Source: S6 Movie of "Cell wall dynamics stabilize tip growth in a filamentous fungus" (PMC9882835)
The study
The authors map cell wall thickness around live hyphae of Aspergillus nidulans, image secretory vesicles at the same time, perturb growth or trafficking, and compare the measurements with a mathematical model of tip growth.

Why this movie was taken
It is one of the tests in which vesicle trafficking is altered. A growing hypha is treated with a low dose of benomyl (4.8 µg/mL in the methods), a drug that depolymerizes microtubules, the tracks along which vesicles travel to the tip. Grey: mCherry-RAB11, marking post-Golgi exocytic vesicles. The coloured circles drawn along the cell outline are not fluorescence: they give local wall thickness h, from blue (0 nm) to red (200 nm), computed from the distance between a plasma membrane label and a lectin on the outer wall surface. Single panel, mid-plane spinning-disk confocal images, 8 frames, clock from -9 to 39 min; time zero is presumably benomyl addition. The scale bar length is not given for the movie (2 µm in the related figure).

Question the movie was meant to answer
What happens, if anything, to the vesicle signal, wall thickness, growth and shape of the hypha when microtubules are depolymerized?

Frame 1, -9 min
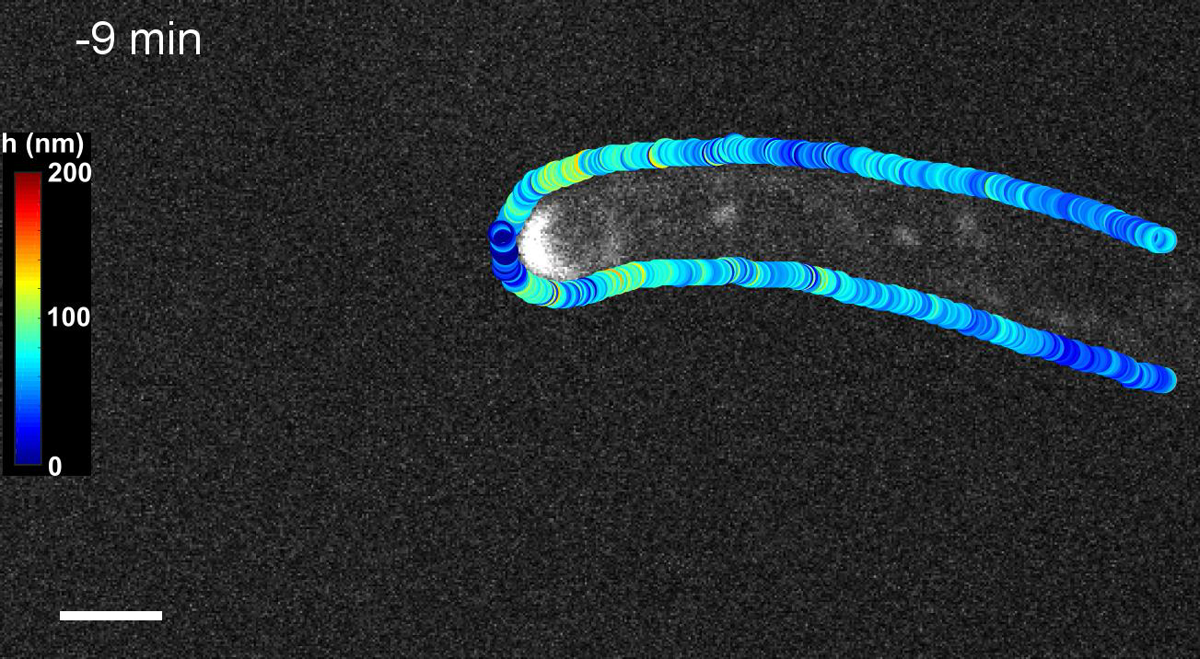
This hypha extends only at its apex, where turgor stretches a young, deformable wall while exocytosis supplies membrane and wall synthases. In A. nidulans, kinesins carry post-Golgi RAB11 vesicles along microtubules toward the tip. Actin and myosin-5 then gather them beneath the apical membrane, and endocytosis behind the apex recycles membrane and cargo. Growth should therefore depend on a balance: expansion thins the apical wall while secretion rebuilds it. Benomyl will test that balance by removing the long-range tracks, without directly attacking actin or the wall.

Before the drug, the hypha is strongly polarized. RAB11 vesicles are packed into a dense cap at the apex, with only faint signal and a few weak patches in the cytoplasm behind, so supply is focused on one site. The wall is thinnest directly over this cap, near the bottom of the scale, rises to roughly 100 nm or slightly more on the shoulders, and is mostly about 40-80 nm along the shank. A thin wall where vesicles are richest suggests that expansion there probably keeps pace with delivery, although near-zero values should not be read as an absent wall. This pattern and the tapered dome fit an actively growing tip, but one frame cannot show the growth rate.

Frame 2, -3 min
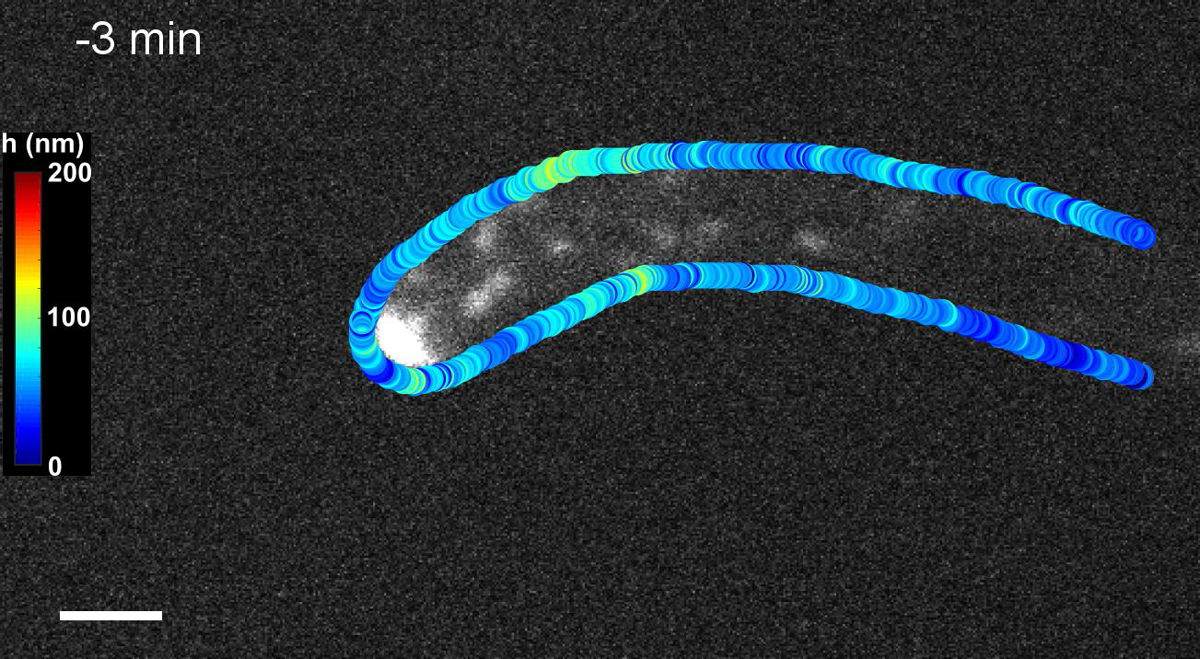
The hypha is still growing by tip extension before the drug, now confirmed by movement: its apex advances about one and a half scale bars in 6 min (roughly 0.5 µm/min if the bar is 2 µm) while the older shank keeps its shape. The thicker wall patches on the former shoulders stay close to where they were and now lie on the flanks, as expected if wall stops expanding once the apex moves past. The newly built flanks are mostly about 40-80 nm thick, so synthesis has broadly kept up with expansion.

The tip also bends toward one flank. The RAB11 cap was already skewed that way and stays concentrated at the advancing apex, so off-centre secretion probably steers growth. More RAB11 patches lie behind it, perhaps vesicle clusters in transit or late-Golgi compartments. The wall over the cap now measures about 35-60 nm instead of near zero. Its lowest local value still lies next to the centre of the cap, but most of it is hardly thinner than the new flanks, so rapid growth does not require an exceptionally thin apex and a single profile is noisy. This is the baseline for benomyl.

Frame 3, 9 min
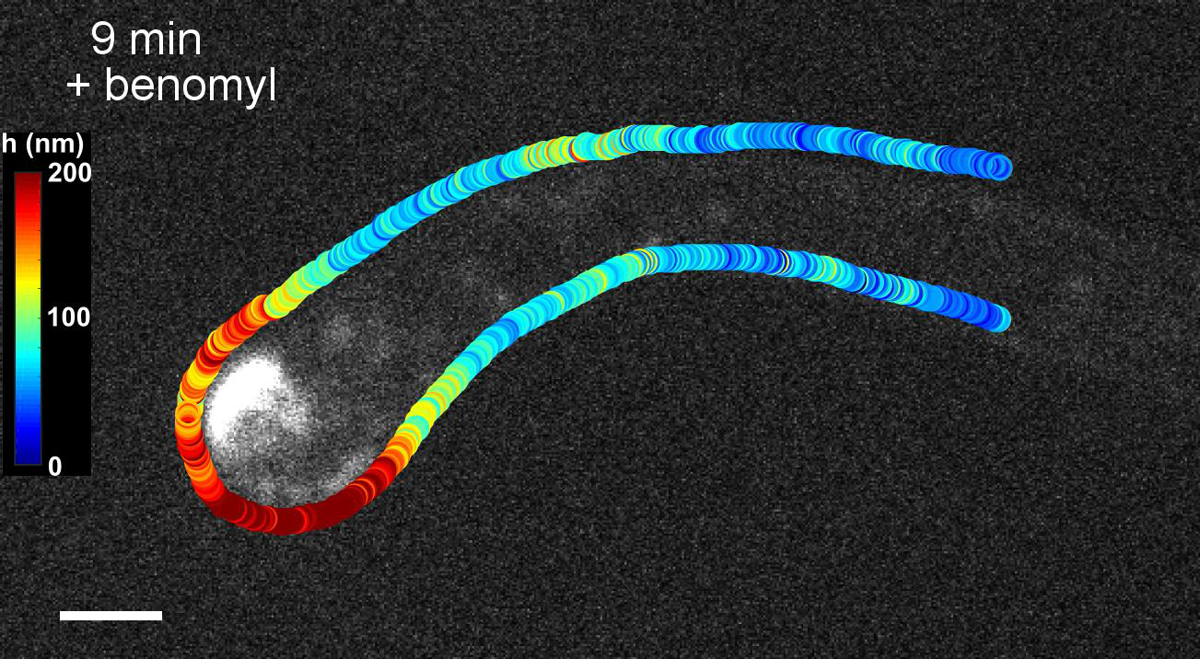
Within 9 min of benomyl, secretion in this hypha has lost its focus, and growth has changed from narrow tip extension to swelling. The new apex is a bulb roughly 1.7 times as wide as the shank. It advanced only about two scale bars in 12 min, which averages slower than before the drug. The RAB11 cap has spread into a crescent on one side of the bulb, with weaker signal along the opposite flank, so vesicles still reach the apical region, perhaps held there by actin or already stockpiled.

Wall across the bulb measures about 130-200 nm, while older shank wall is nearly unchanged. The thickening therefore lies in wall built or remodelled since the last frame, probably because synthesis now outpaces local expansion, although a wall-stress response could contribute. The thickest wall lies away from the main crescent, possibly where the cap passed earlier. Wall beside the crescent is thick too, so vesicle richness alone does not keep wall thin.

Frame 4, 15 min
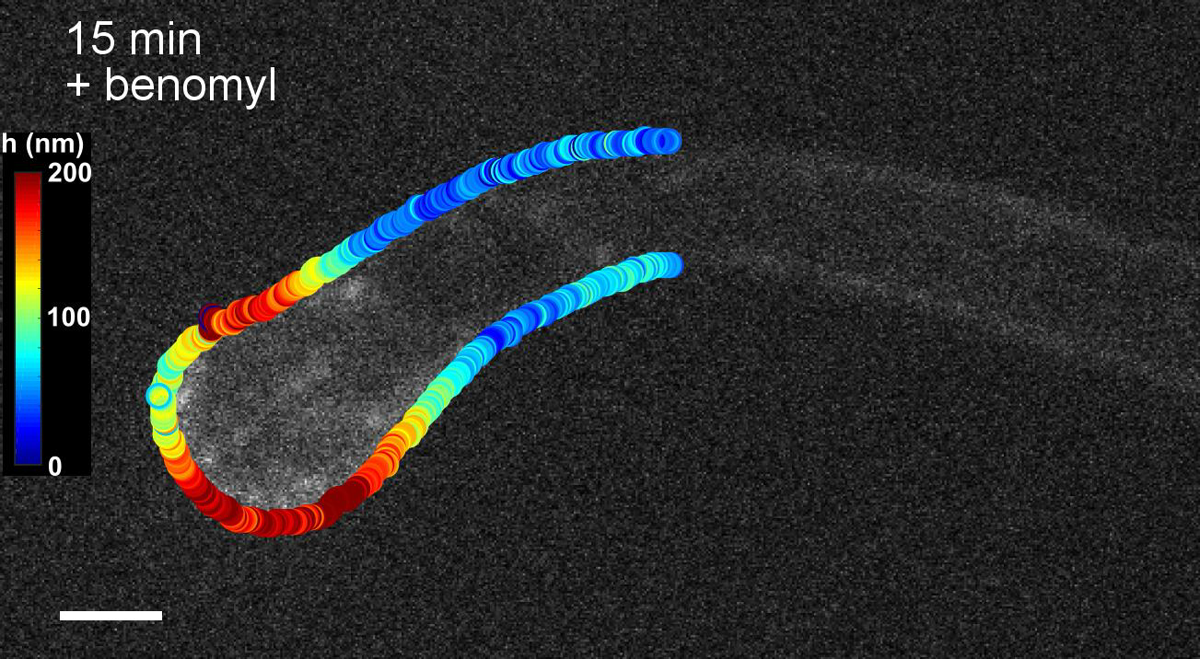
The hypha has now lost its apical vesicle store, and its growth has almost stalled. The RAB11 crescent is gone, leaving weak, grainy signal through the bulb, stronger along its cortex. This suggests the crescent was mostly a leftover stockpile: without microtubule resupply, its vesicles have probably fused or drifted away. Bleaching is unlikely to explain the loss, because the faint signal inside the distant shank did not dim over the same 6 min; a faint line has even appeared along the shank's edges.

The bulb bulges by only about a third of a scale bar in 6 min, roughly a fifth of the pre-drug rate. That growth is local: the wall moves outward where the crescent lay, while the opposite side of the bulb stays put. On the advancing face, wall falls from about 130-170 nm to about 90-130 nm, whereas the stationary side stays near 180-200 nm and the adjacent shoulder is similarly thick. Vesicle-rich membrane probably marked where wall could still yield, so residual expansion thinned it there. Shank wall remains thin, so thickening is still confined to the bulb.

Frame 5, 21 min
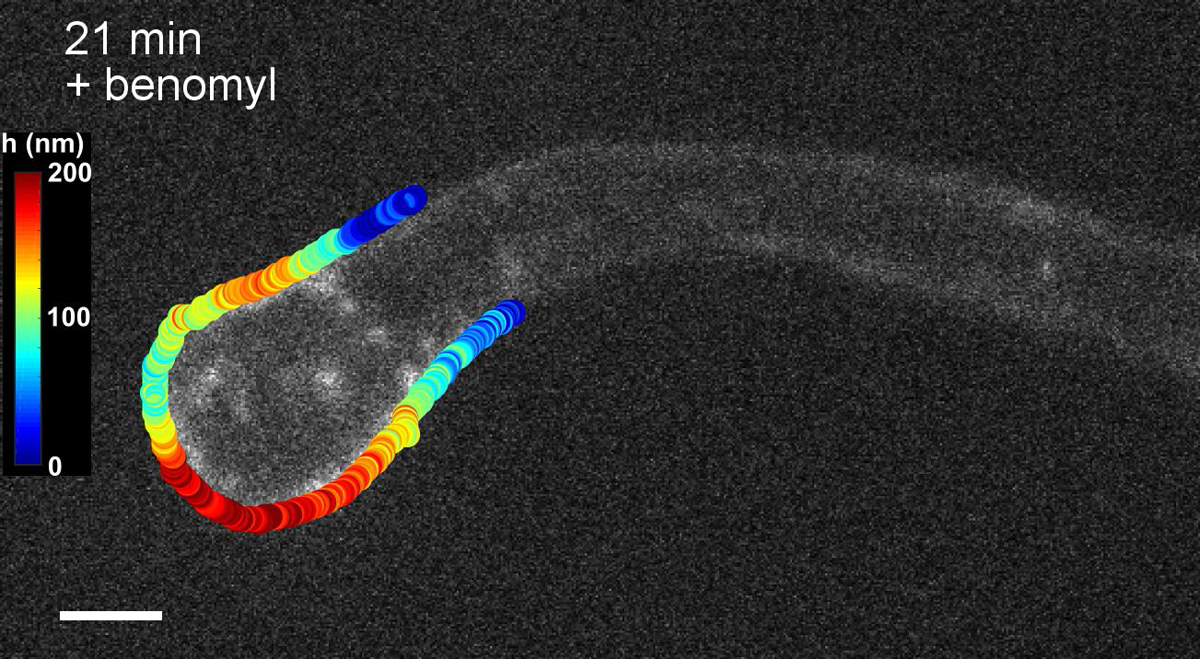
The hypha's growth remains nearly stalled, and its RAB11 has gathered into several discrete patches inside the bulb instead of rebuilding an apical cap. RAB11 also lines the cortex at broadly similar levels beneath the thick side, the edge of the face and the thinner wall toward the neck. In A. nidulans, RAB11 loads onto late Golgi as it matures into secretory vesicles (PMC6946167), so the patches are probably Golgi or vesicle clusters that form without being carried to one site. RAB11 signal has also risen in the bulb and along the shank while the background stayed steady. The cell therefore probably keeps making or spreading these membranes, and the cortical signal is not just a residue of the lost cap, although a focus change could contribute.

The bulb's outer face barely advances, and the neighbouring shoulder bulges only about a tenth of a scale bar once slight cell drift is allowed for. Yet wall thins there: the face falls to about 80-110 nm and the shoulder from about 160-200 to 110-150 nm. So little stretching seems insufficient to explain this; wall remodelling or measurement error may contribute. The opposite side, still about 170-200 nm, hardly moves. The thickness map now stops near the bulb, so most shank wall is unmeasured.

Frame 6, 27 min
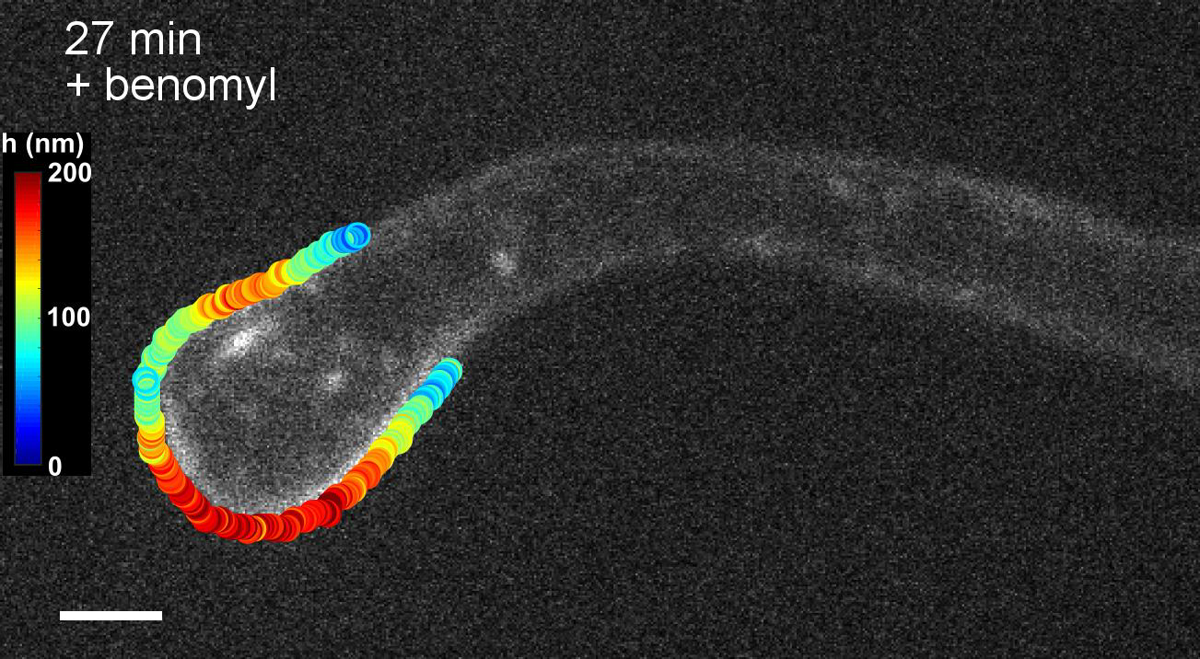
The hypha has not regained tip growth: once a slight whole-bulb shift is allowed for, its outline advances by less than a tenth of a scale bar in 6 min. The wall pattern holds too, at about 80-110 nm on the former advancing face and 170-200 nm on the opposite side. The persistence of the thin face makes a one-frame measurement error less likely there, and suggests that a thin wall alone does not drive expansion without focused delivery.

RAB11 now forms a more continuous cortical band along the face, the thick side and the flank toward the neck. Vesicles therefore probably still reach the membrane, perhaps by diffusion or actin, but over a broad area. The band lies under wall that is not visibly expanding, so docking or unfocused secretion could occur without growth. Inside, one bright, elongated RAB11 patch now lies near the shoulder, about half a scale bar from the nearest patch seen 6 min earlier, so it may have moved there or formed anew. It could be late Golgi, clustered vesicles or an early attempt at repolarization, which this frame cannot distinguish.

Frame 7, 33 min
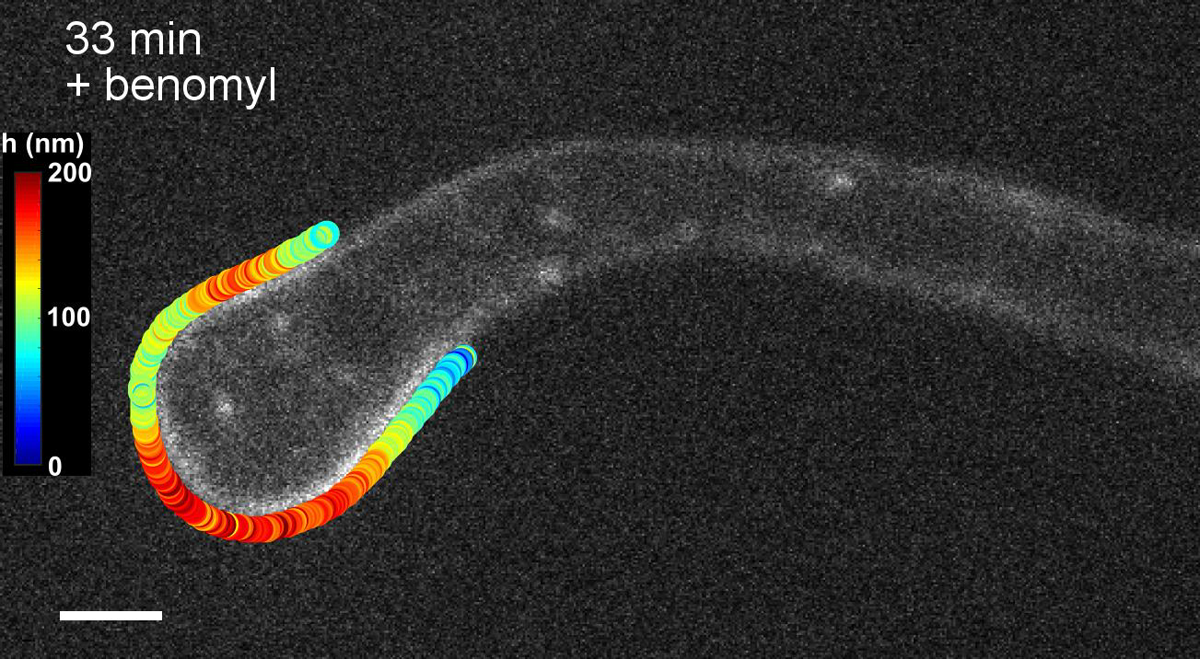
The hypha still has no tip, and its secretory system is now even more evenly spread. RAB11 lines nearly the whole bulb cortex, including the shoulder and neck flank, where the signal is clearer than before. The bright elongated patch near the shoulder is gone, leaving weak, scattered puncta, which counts against it being a lasting new growth site. Its vesicles may have dispersed to the nearby cortex, but frames 6 min apart cannot trace them, and it may have left the focal plane.

Expansion remains small and local: the shoulder moves outward by about a tenth of a scale bar while the thick side stays put. The shoulder's wall remains about 140-170 nm, and the outer face rises slightly to about 100-115 nm. Wall synthesis is probably matching the little stretching that remains, so diffuse delivery may maintain or add wall without driving extension. The thick side remains near 160-190 nm, with no further obvious thickening.

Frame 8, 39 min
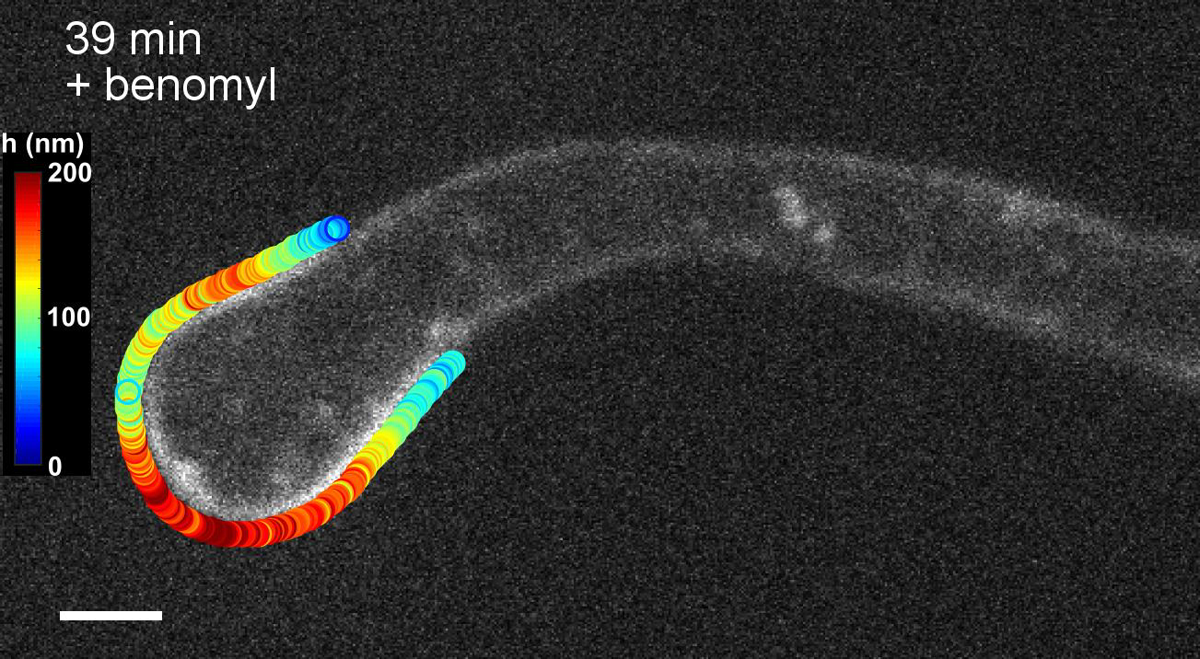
The hypha ends the movie without a tip. Its outer face shifts by about a tenth of a scale bar, but most of the bulb, including the neck flank, moves the same way, so drift explains much of this and any real expansion is near the detection limit.

RAB11 still lines nearly the whole bulb cortex. A brighter patch now lies just inside the thick wall beside the outer face, and others sit near the neck and in the shank. Vesicle or late-Golgi clusters thus still form, but none has become a growth site; earlier patches did not last either.

The wall pattern persists: about 95-120 nm on the face, 130-165 nm on the shoulder and 170-200 nm on the thick side, where changes are within frame-to-frame noise. Most thickening came early, as the tip swelled. The likeliest explanation is that microtubules focus secretion to sustain expansion; without them, delivery continues broadly while thick wall persists. A wall-stress response remains possible.

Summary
A. nidulans hyphae extend where turgor stretches young apical wall while secretion rebuilds it. Before benomyl (-9 and -3 min), this hypha held a dense RAB11 cap under a mostly thin apical wall and advanced about one and a half scale bars in 6 min. The flanks it left behind were mostly 40-80 nm thick, so synthesis broadly kept up with expansion.

By 9 min in benomyl, the tip had swollen into a bulb. RAB11 had spread into a lopsided crescent, and the bulb wall measured about 130-200 nm while the shank stayed thin. By 15 min the crescent was gone and expansion had fallen to about a fifth of the pre-drug rate. From 21 to 39 min the hypha barely lengthened, but its bulb kept widening slowly: about 2.0 scale bars across at 9 min, 2.2 at 21 and 2.4 at 39, twice the shank width. RAB11 formed short-lived internal patches and an increasingly bright, continuous cortical band. The side opposite the last yielding face stayed near 160-200 nm, whereas that face thinned to about 80-110 nm by 21 min, then stayed at roughly 80-120 nm. No tip reformed.

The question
After benomyl, this hypha lost its focused RAB11 cap, swelled, thickened its apical wall and nearly stopped extending. The movie shows these changes clearly for one cell: compare -9 with 9 min for shape and wall, 9 with 15 min for cap loss, and 21-39 min for the lasting stall. An untreated hypha in the study's S2 movie keeps its cap and goes on extending for 16 min without such thickening.

It answers the cause only partly. Wall was already thick at 9 min while vesicles were still abundant, so the order of defocusing, slowing and thickening falls within an unsampled 12 min. Synthesis outpacing expansion fits, but a stress response is not excluded. In the study's S7 movie, a sarA6 hypha shifted to 37 °C also loses its cap, bulges and thickens its wall without benomyl, so this outcome is not specific to microtubule loss. Nor are microtubules strictly required for polarity: wild-type A. nidulans still forms short germ tubes in benomyl, with myosin-5 essential there (PMC3237463). There is no solvent control or washout, microtubules are not shown, and late shank wall is unmeasured.

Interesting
1. The bulb's wall stays asymmetric: the last face to yield remains thinner than the opposite side. Local expansion history may be recorded in the wall. The pattern is reasonably secure, the cause uncertain. Frequent imaging from drug addition, with labelled chitin and glucan synthases, could separate less stretching from more synthesis.

2. Thin wall does not guarantee expansion. The 80-110 nm face nearly stalls, and thinner shank wall did not visibly widen before the drug. Wall cross-linking or turgor may matter as much as thickness. I am moderately confident; osmotic shifts measuring local wall strain would test it.

3. RAB11 lines the bulb cortex and also outlines the shank, faintly at 15 min and then more brightly to 39 min, although exposed shank showed no such line at 9 min. Secretion may become diffuse, or vesicles may dock without fusing. Altered display contrast is unlikely, because the background and its noise stay steady while the cell brightens. A focus change or growing bleed-through from the membrane label could still contribute, so the brightening is secure but its meaning is not. Single-label controls, exocyst imaging and a pH-sensitive fusion reporter, with and without actin inhibition, could distinguish these.

